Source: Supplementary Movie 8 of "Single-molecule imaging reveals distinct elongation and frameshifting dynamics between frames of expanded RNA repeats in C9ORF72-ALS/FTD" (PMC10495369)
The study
The authors image translation of single mRNAs in living human U-2 OS cells to study how ribosomes translate the expanded GGGGCC repeat of C9ORF72-ALS/FTD. Depending on reading frame, the repeat encodes different dipeptide repeats, including poly-GA and poly-GR.

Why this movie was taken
It is a fluorescence recovery after photobleaching (FRAP) experiment on single translation sites. Cells stably express an AUG-started reporter with SunTag before 70 repeats, in the GA frame (left) or GR frame (right). Green (ST) is SunTag on nascent peptides, bound by scFv-sfGFP; mRNAs are tethered to the plasma membrane. The RNA channel (red in the legend) is not evident in the frames checked. After a short pre-bleach period, a translation site is bleached with a focused 488 nm laser; green images are then taken every 5 s for 10 min. Circles appear to mark the measured sites; the plot below shows intensity (AU) against time (s), with colours matching the circles (cyan GA, magenta GR). The clock appears to be min:s. No scale bar is visible.

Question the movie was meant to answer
How does the SunTag signal at a single translation site change over time after bleaching in each reporter?

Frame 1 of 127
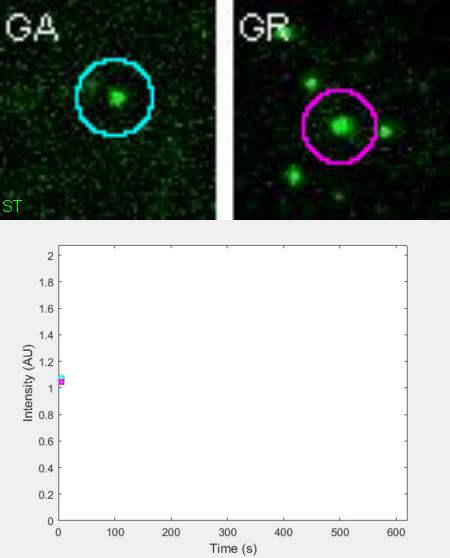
In each panel, ribosomes are translating a single reporter mRNA tethered beneath the plasma membrane of a living U-2 OS cell. Each ribosome initiates at the AUG and first makes the SunTag epitopes, which bind scFv-sfGFP as they emerge, then enters the 70 repeats in the GA or GR frame. Because SunTag comes first, a nascent chain stays labelled while its ribosome crosses the repeat, until the chain is released. A bright spot is therefore probably a polysome carrying several tagged chains.

Bleaching will darken the sfGFP on existing chains without, ideally, stopping translation. In other SunTag work scFv binds tightly, so recovery should mainly report new ribosomes making fresh epitopes while older ribosomes finish and leave with dark chains. Ribosomes that slow or stall in the repeat should delay that replacement, although slow initiation or scFv exchange could also shape the curve.

Both sites are now in their pre-bleach state: each circled site holds a compact SunTag focus above the diffuse scFv background, and both traces start just above 1. These values look normalised, so they do not show equal ribosome loads. The GR site has several neighbouring foci, probably other translation sites or released tagged proteins, which may serve as unbleached references.

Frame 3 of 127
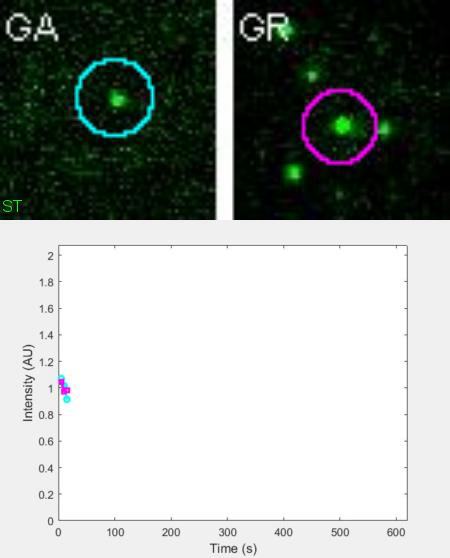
Both polysomes remain in their pre-bleach state, with SunTag-bearing nascent chains still held on the mRNA. Each focus has stayed compact and nearly in place over about 10 s, as expected for an mRNA tethered to the membrane, while the neighbouring GR foci shift only slightly.

The GA signal slips from about 1.07 to 0.91 and the GR signal from about 1.04 to 0.98. Release of a finished chain could lower a site's signal, but three points cannot separate that from small focus changes, measurement noise or mild bleaching by imaging, so I would not read a difference between reading frames here. Each trace's three values average close to 1, which supports the earlier view that each site is scaled to its own pre-bleach mean. This scatter of roughly 5 to 10% sets the minimum change worth interpreting once the chains are bleached.

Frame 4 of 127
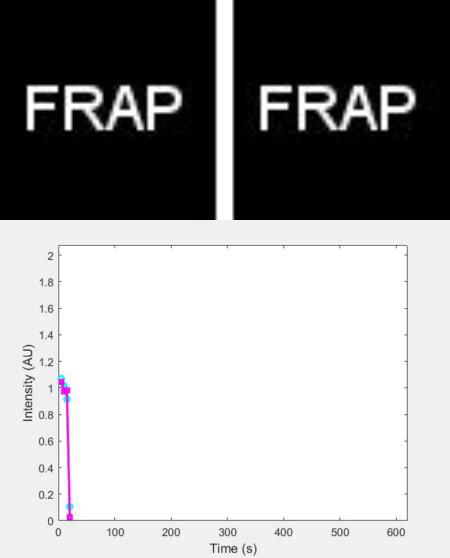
The 488 nm pulse has destroyed the fluorescence of the scFv-sfGFP bound to nascent chains at both sites, so the ribosomes there should now be carrying dark SunTag peptides. Between 15 and 20 s the GA signal falls from about 0.91 to 0.1 and the GR signal from about 0.98 to 0.02. Such a synchronous loss in one step, at the marked bleach, is photochemical and does not mean that both mRNAs released their chains. A title card hides the sites, so whether the mRNAs stayed in place must wait for the next images.

Most old label is gone, so later signal should mainly report fresh scFv-sfGFP arriving from the unbleached cytoplasmic pool. At the few amino acids per second measured for elongation in other work, each ribosome could make only about one new epitope in 5 s. GA's slightly higher residue is therefore probably incomplete bleaching or background, and is within the earlier scatter.

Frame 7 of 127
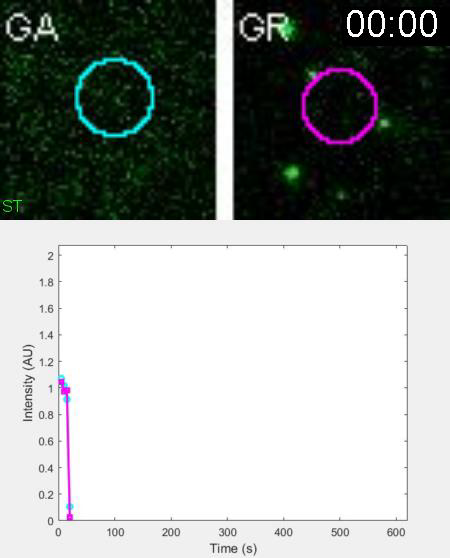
Both translation sites are now dark, and this is the starting point for recovery: any ribosomes still on these mRNAs carry SunTag chains whose bound scFv-sfGFP no longer fluoresces. Neither circle holds a distinct focus, which matches the near-zero values, and GA's residual of about 0.1 looks more like background than surviving label. The traces have gained no point since the title card, and the clock now reads 00:00, so the 20 s point probably belongs to this first post-bleach image.

The bleach is local but not perfectly confined. The farthest neighbour of the GR site keeps about 90% of its SunTag signal, while the two nearer ones fall to roughly 60% and a third, probably from stray bleaching, with some focus change possible. The cell therefore still has fluorescent label, but only the far focus is a fair unbleached reference. Diffuse scFv signal inside the GA circle resembles its surroundings, as expected if free scFv-sfGFP diffuses back within seconds; label supply is therefore probably not limiting there. With no RNA signal evident, darkness alone cannot show that either mRNA is still present or translating. A focus returning in place would support both.

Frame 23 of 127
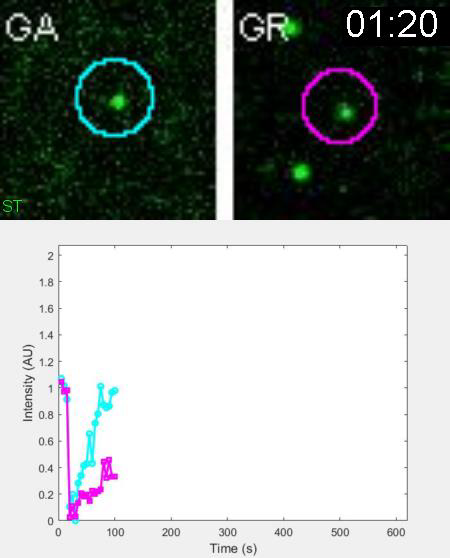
Both mRNAs are probably still in place and translating: a compact SunTag focus returns within each circle by 15 s after the bleach and then stays nearly in place, as expected if ribosomes on the tethered mRNA expose fresh epitopes to fluorescent scFv-sfGFP. The GR focus returns slightly displaced, but its two nearest neighbours have shifted the same way, so it is probably the same mRNA.

The two sites then diverge. GA climbs almost steadily from near zero to about 1.0 by 55 s after the bleach, then holds at roughly 0.85 to 1.0. GR reaches about 0.2 within 20 s, stays there until about 55 s, then steps to between 0.33 and 0.46. Dark chains held by ribosomes slowed in the GR repeat, blocking new entry, could explain this; fewer initiations or less free scFv in that cell could too. GA's recovery is quick for complete ribosome turnover, so a burst of initiation or some scFv exchange may contribute.

GA's brief 0.64-to-0.44 drop shows that my earlier 5 to 10% scatter estimate was too small, but the gap between sites now exceeds it. The focus closest to the GR site regains its pre-bleach level by 20 s and is gone by 35 s, so single foci here can fade within seconds. This is one site per reporter.

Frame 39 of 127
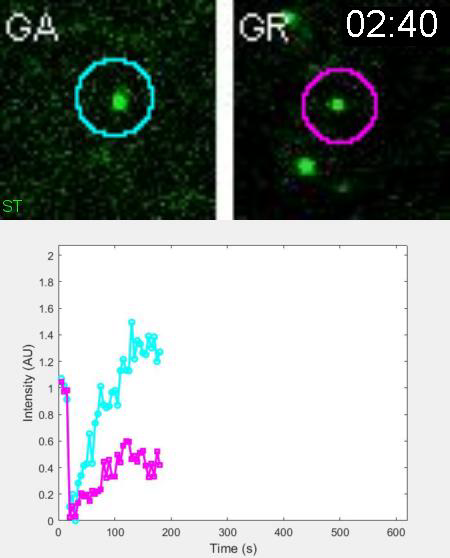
The two polysomes now hold different levels. The GA mRNA carries more fluorescent SunTag than before the bleach: its signal climbs from about 0.9 at 85 s after the bleach to a 1.45 peak at 110 s, then stays near 1.2 to 1.4. Exchange of scFv on the old chains alone should not exceed 1, so GA ribosomes have probably initiated in a burst and increased their load, although focus or the short baseline may contribute. The earlier GA hold was therefore a pause, not its final plateau.

The GR site rises to about 0.6 by 105 s, then fluctuates between 0.33 and 0.53 with no further gain. Its focus persists, so some fresh epitopes are present, but about half or more of the original signal has not returned. Ribosomes stalled in the repeat with dark chains would fit, as would reduced initiation. The unbleached neighbour is mostly 10 to 40% brighter than before the bleach through this stretch, which argues against general focus loss or severe imaging bleaching, but it does not test the free scFv supply.

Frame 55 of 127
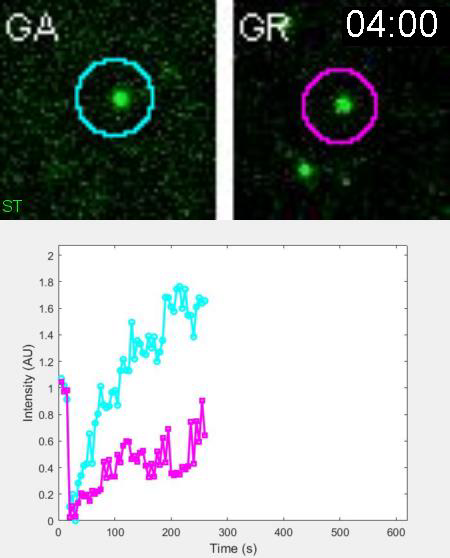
The GR polysome is now gaining fluorescent SunTag again, so its recovery looks delayed rather than blocked. After two single-image highs of 0.62 and 0.69 its signal stays near 0.35 to 0.4 from 180 to 210 s after the bleach, then varies between 0.46 and 0.9 through 240 s. The site's focus brightens while its neighbour does not, which argues against a shared focus change. Ribosomes slowly clearing the GR repeat would let new ones load, but a late rise in initiation would look the same. The swings of about 0.3 within 5 s are too fast to read as ribosome turnover.

The GA mRNA gains still more tagged chains, stepping to about 1.7 by 170 s and mostly holding 1.55 to 1.75, apart from a dip to 1.4. Initiation has probably outpaced release, and slower transit through the GA repeat could contribute.

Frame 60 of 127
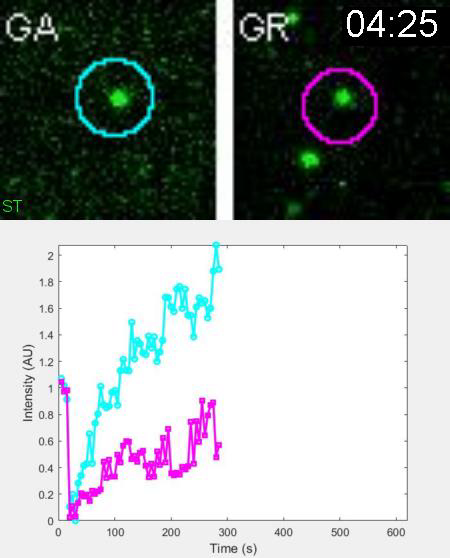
The GA polysome probably carries its largest load of fluorescent nascent chains so far, while the GR polysome's gain does not hold. GA stays between 1.5 and 1.7 until 250 s after the bleach, then reaches 1.9 to 2.1, about twice its pre-bleach level. Several ribosomes exposing epitopes together could add to the signal, but most of that rise takes only 10 s, so noise or focus probably exaggerates it.

GR climbs from about 0.64 to 0.89 by 255 s, then falls to 0.48 in one step and is only 0.57 at 265 s. Its neighbour also brightens during the climb, so a shared focus change may have helped; it stays bright through the drop, so the loss is local. Release of a finished tagged chain can be this abrupt, so my dismissal of 5 s swings as ribosome turnover holds better for gains than for losses. Similar GR dips have reversed before, however, so release is unproven. The focus persists, so the mRNA still holds labelled chains.

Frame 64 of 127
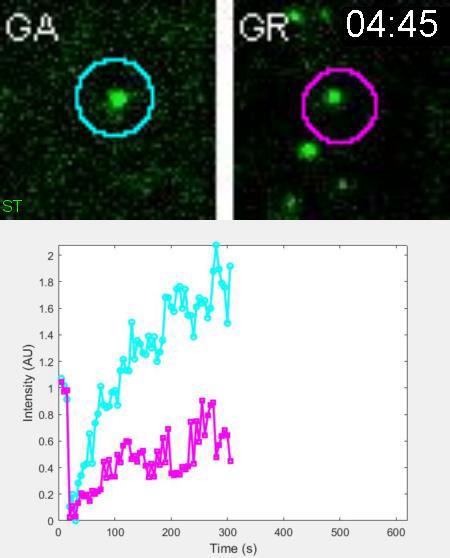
Neither polysome makes a lasting gain here, as if new labelled chains are being added about as fast as they leave. The GA signal eases from about 1.9 to 1.76, dips to 1.5 at 280 s after the bleach and returns to 1.9 within 5 s. Ribosomes adding about one epitope each in that time could hardly rebuild so much label, so the dip is probably noise or focus rather than chain release. GA's load still exceeds its pre-bleach level, but the 2.1 peak was not sustained, which weakens my claim of a record load.

The GR signal recovers from 0.57 to about 0.68, then drops to 0.45. The earlier abrupt fall therefore reversed in part, making release of one finished chain a less convincing explanation. The neighbouring focus stays bright during the latest drop, so that drop is again local. Both compact foci persist, so both mRNAs still hold labelled chains, with GR's fluorescent load well below its starting value.

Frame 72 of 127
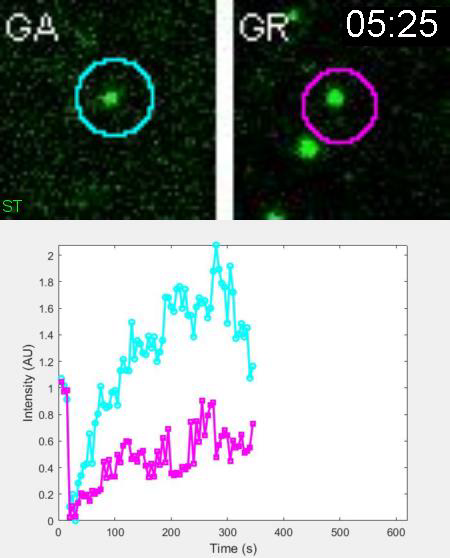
The GA polysome is now losing labelled chains faster than it adds them, probably because ribosomes that loaded after the bleach are finishing the repeat and releasing fluorescent peptides. Its signal falls from about 1.9 to 1.4 within 10 s, holds at 1.4 to 1.5 for about 20 s, then drops to 1.08 and is 1.16 at 325 s after the bleach. The first loss persists, unlike earlier dips, so chain release is more credible here, and the balance I inferred in the last note has tipped for GA. The dimmer focus also shifts slightly and looks less compact. Movement out of focus could therefore contribute, and this panel has no neighbouring focus to test that.

The GR polysome shows no clear net change: it stays between about 0.5 and 0.65, then rises to 0.73 in one step. Its neighbour's total signal does not rise with it, so the step is local, but one image is within the site's usual scatter and is too fast for new epitopes to explain. The gap between reporters has narrowed mainly through GA's loss, not faster GR recovery.

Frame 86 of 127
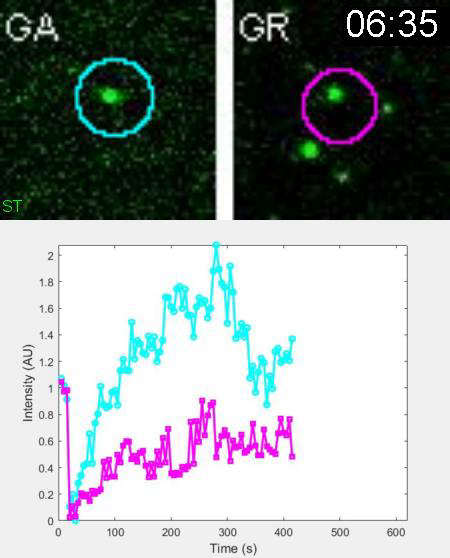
The GA polysome stops losing labelled chains and probably begins to reload, as new initiation again keeps pace with peptide release. Its signal wavers between about 0.9 and 1.2 until 360 s after the bleach, steps to 1.3, then holds near 1.2 to 1.4 through 395 s. The focus is compact again even while the signal is near 1.0, so the earlier decline is less likely to be only defocus and more likely to include real chain release. A rise and fall over minutes would fit ribosomes loading in a burst and then finishing, but one site cannot establish bursting.

The GR polysome remains in slow or incomplete recovery. Its signal mostly stays between 0.5 and 0.77, ending at 0.49, with no gain beyond its flicker. The persistent focus shows that fluorescent chains are still there, but not whether ribosomes are stalled or initiating rarely. A focus beside the site, barely detectable at 330 s, stays put and more than triples by 395 s. A stationary spot that brightens step by step is more like another GR mRNA loading ribosomes than a released SunTag protein, although movement into focus is possible.

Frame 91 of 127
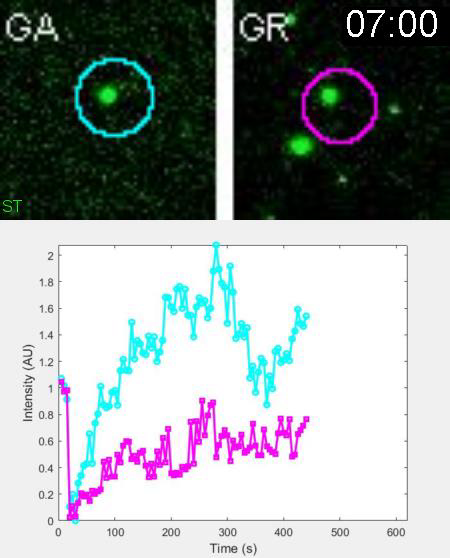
The GA polysome is reloading: its ribosomes have probably entered a second wave of initiation, adding tagged chains faster than finished ones leave. Its signal rises from about 1.37 to 1.59 by 405 s after the bleach and then holds near 1.5, continuing the climb from the 0.87 low at 350 s. This supports the reload suggested in the last note. Replacement of dark scFv on old chains is an unlikely source, since the site had already passed its starting level. The climb is roughly half as steep as the first recovery, as expected if bright chains are now also being released, whereas early on most departing chains were dark.

The GR polysome climbs over five successive images from 0.48 to 0.76, and keeps rising when its neighbour briefly dims, so shared focus change does not explain all of it. It only returns to its recent highs, however, so more ribosomes clearing the repeat or initiating remains a guess.

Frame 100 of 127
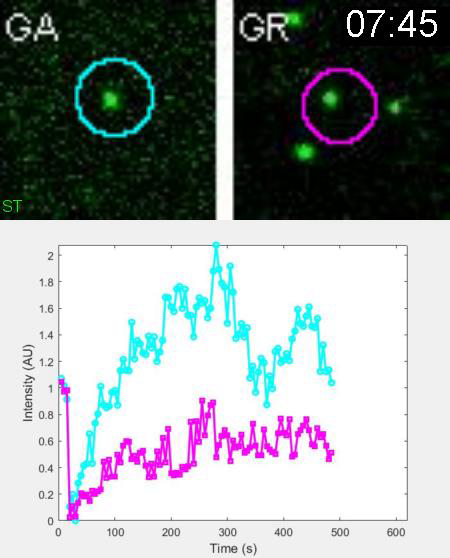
The GA polysome's second wave has ended, and it is again losing fluorescent chains faster than it adds them. Its signal holds near 1.5 to 1.6 until 440 s after the bleach, drops to about 1.1 in one step, rebounds briefly to 1.3, then falls to 1.04 by 465 s as the focus dims. Since several low points follow, release of finished chains is a credible cause; the steep loss after a slower build-up also fits, because a ribosome gains epitopes gradually but loses a whole tagged chain at once. The partial rebound means I cannot count individual releases, and movement out of focus remains possible.

The GR polysome's five-image climb has not lasted: it falls from 0.76 to about 0.5, within its earlier range, so that climb was probably fluctuation rather than faster repeat clearance. It keeps a labelled focus, but its slow or incomplete recovery persists.

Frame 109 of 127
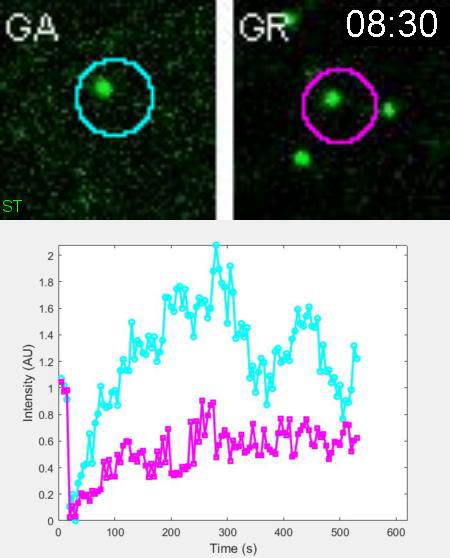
The GA polysome keeps losing labelled chains and then appears to begin another reload. Its signal declines over about 20 s to 0.78 at 485 s after the bleach, the lowest since early recovery, then climbs to 0.98 by 500 s. Because the focus stays compact during much of this decline, peptide release remains credible. The next step, to 1.31 within 5 s, is too large for ribosomes adding about one epitope each. It comes as the focus drifts within the circle, so better focus probably exaggerates it, and two high points do not yet establish a third wave of initiation.

The GR polysome still flickers around a partial level, rising to 0.72 and dropping to 0.52, so its recovery remains slow or incomplete. The unbleached neighbour stays bright through that drop. Earlier it loses about half its signal for one image, at 475 s, without the GR site following, so brief swings here are local to each focus and one image says little about either mRNA. The two sites nearly match near GA's minimum, so a single late time point says little about the reading frame. GA's faster early refilling and higher load through most of the recovery separate these two sites better.

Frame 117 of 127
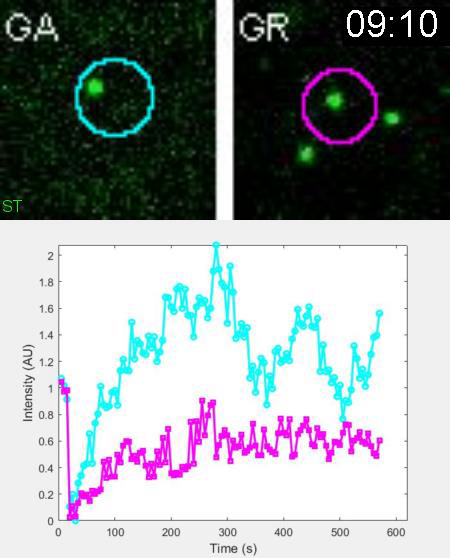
The GA polysome is reloading in what is probably a third wave of initiation, after the abrupt high seen last time proved transient. Its signal slips from 1.23 to about 1.0 by 525 s after the bleach, then climbs over five images to 1.55 at 550 s. Because the focus stays compact and within the circle as it drifts, a build-up of newly tagged chains is credible. From the 485 s low, the net climb is about as steep as the second wave's, so similar loading could explain both, but two dips and refills do not establish a regular cycle. The last step is within single-image noise.

The GR polysome stays between about 0.5 and 0.67, a partial level it has broadly held for nearly five minutes. An unbleached neighbour dims over the last 25 s but only to its pre-bleach brightness, so severe imaging bleaching is not the cause. The focus that began to grow beside the site at about 330 s now rivals that neighbour. If it is another GR mRNA filling with ribosomes, as seems likely, lack of free scFv cannot explain the plateau either. Long-stalled ribosomes holding dark chains would fit, but so would fewer initiations on this mRNA than before the bleach, with labelled chains added and released at equal rates.

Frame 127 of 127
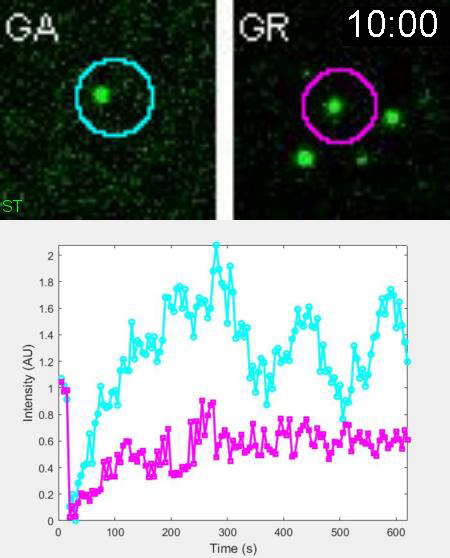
The GA polysome completes its third refill and then starts losing labelled chains again, while the GR polysome holds a steady partial load. GA's signal reaches 1.74 at 570 s after the bleach, so the earlier 1.56 was part of a real climb. It then falls to 1.2 by 600 s, the last three images dropping in succession. The focus stays compact and well inside the circle, which favours release of finished chains over defocus. Chance initiation by a few ribosomes could produce such swings without regular bursts. Because GA ranges from about 0.8 to 2.1, its three pre-bleach images may have caught a low phase, so I read too much into its rise above 1.

GR stays between 0.55 and 0.68, so its mRNA still holds tagged chains after 10 min. Its fast phase is weaker than GA's and its recovery incomplete, consistent with ribosomes held in the GR repeat. However, GR's baseline could equally have been a high phase, and one site per reporter cannot separate stalling from less initiation.

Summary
Ribosomes on a membrane-tethered mRNA start at the AUG, make SunTag epitopes that bind scFv-sfGFP, then cross 70 repeats in the GA or GR frame before releasing the chain. Each focus is therefore probably a polysome. The bleach drops both signals from about 1 to near zero, and a focus returns nearly in place at both sites by 15 s afterwards (all times are post-bleach). This suggests that the mRNAs remain and that ribosomes keep exposing epitopes to fluorescent scFv.

The GA site reaches its starting level by 55 s and about 2.1 at 260 s. It then falls to about 0.9 at 350 s, climbs to about 1.6 near 425 s, drops to 0.78 at 485 s, rises to 1.74 at 570 s and ends at 1.2. Initiation and release probably alternate in dominance.

The GR site stays near 0.2 until 55 s, reaches 0.6 by 105 s, briefly nears 0.9 around 235–255 s, then flickers around 0.6 to the end.

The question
At these two sites the answer is clear. GA refills quickly, passes its starting level and then fluctuates widely (frames 23, 64, 91, 127). GR recovers to only about 60% and holds there (frames 23, 64, 127). Simple exponential fits give about 55 s to a level of 1.4 for GA and 80 s to 0.61 for GR. Fitted to the first 250 s alone, GA gives about 95 s and GR 85 s, so incomplete recovery separates the sites better than the time constant does.

For the reporters in general, the movie answers only partly. It shows one site each, with a three-image baseline that may have caught GA low or GR high. GR ribosomes stalled with dark chains fit the curve, but so does reduced initiation; neither ribosomes nor mRNA can be seen directly. Stalling gains support from the study's run-off movie (Supplementary Movie 7): after harringtonine blocks initiation, nearly all GA foci in the field are gone by 6.5 min, while GR foci keep their number beyond 16 min. Other work also finds that poly-GR stalls ribosomes as it is made (PMC7124463).

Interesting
GA's load rises and falls, with peaks near 260, 425 and 570 s. I am moderately sure the swings are real, since they outlast single-image scatter and the focus stays compact through most of the later ones, but unsure they are regular. Bursts on SunTag mRNAs in HeLa cells last about 10–15 min (PMC13090027), longer than these swings, so chance initiation by few ribosomes may be the better guess. Long unbleached recordings with the mRNA channel, analysed by autocorrelation, would test this.

GR's late signal is unusually steady, 0.55–0.67 near the end. Long-held labelled chains, or balanced addition and release, could explain it; my confidence is low. Bleaching again at the plateau would show whether its chains still turn over, and harringtonine added just before the bleach would show how much recovery needs new initiation.

Foci near the GR site come and go. One beside it at the start is gone by 35 s; another on the same side is barely detectable at 330 s and grows to about eight times that signal by 540 s, staying nearly in place. The second is probably a GR mRNA loading ribosomes over some three minutes, which would mean that free scFv was not limiting in this cell. Movement into focus is the main alternative, and a visible RNA channel with puromycin would separate them.

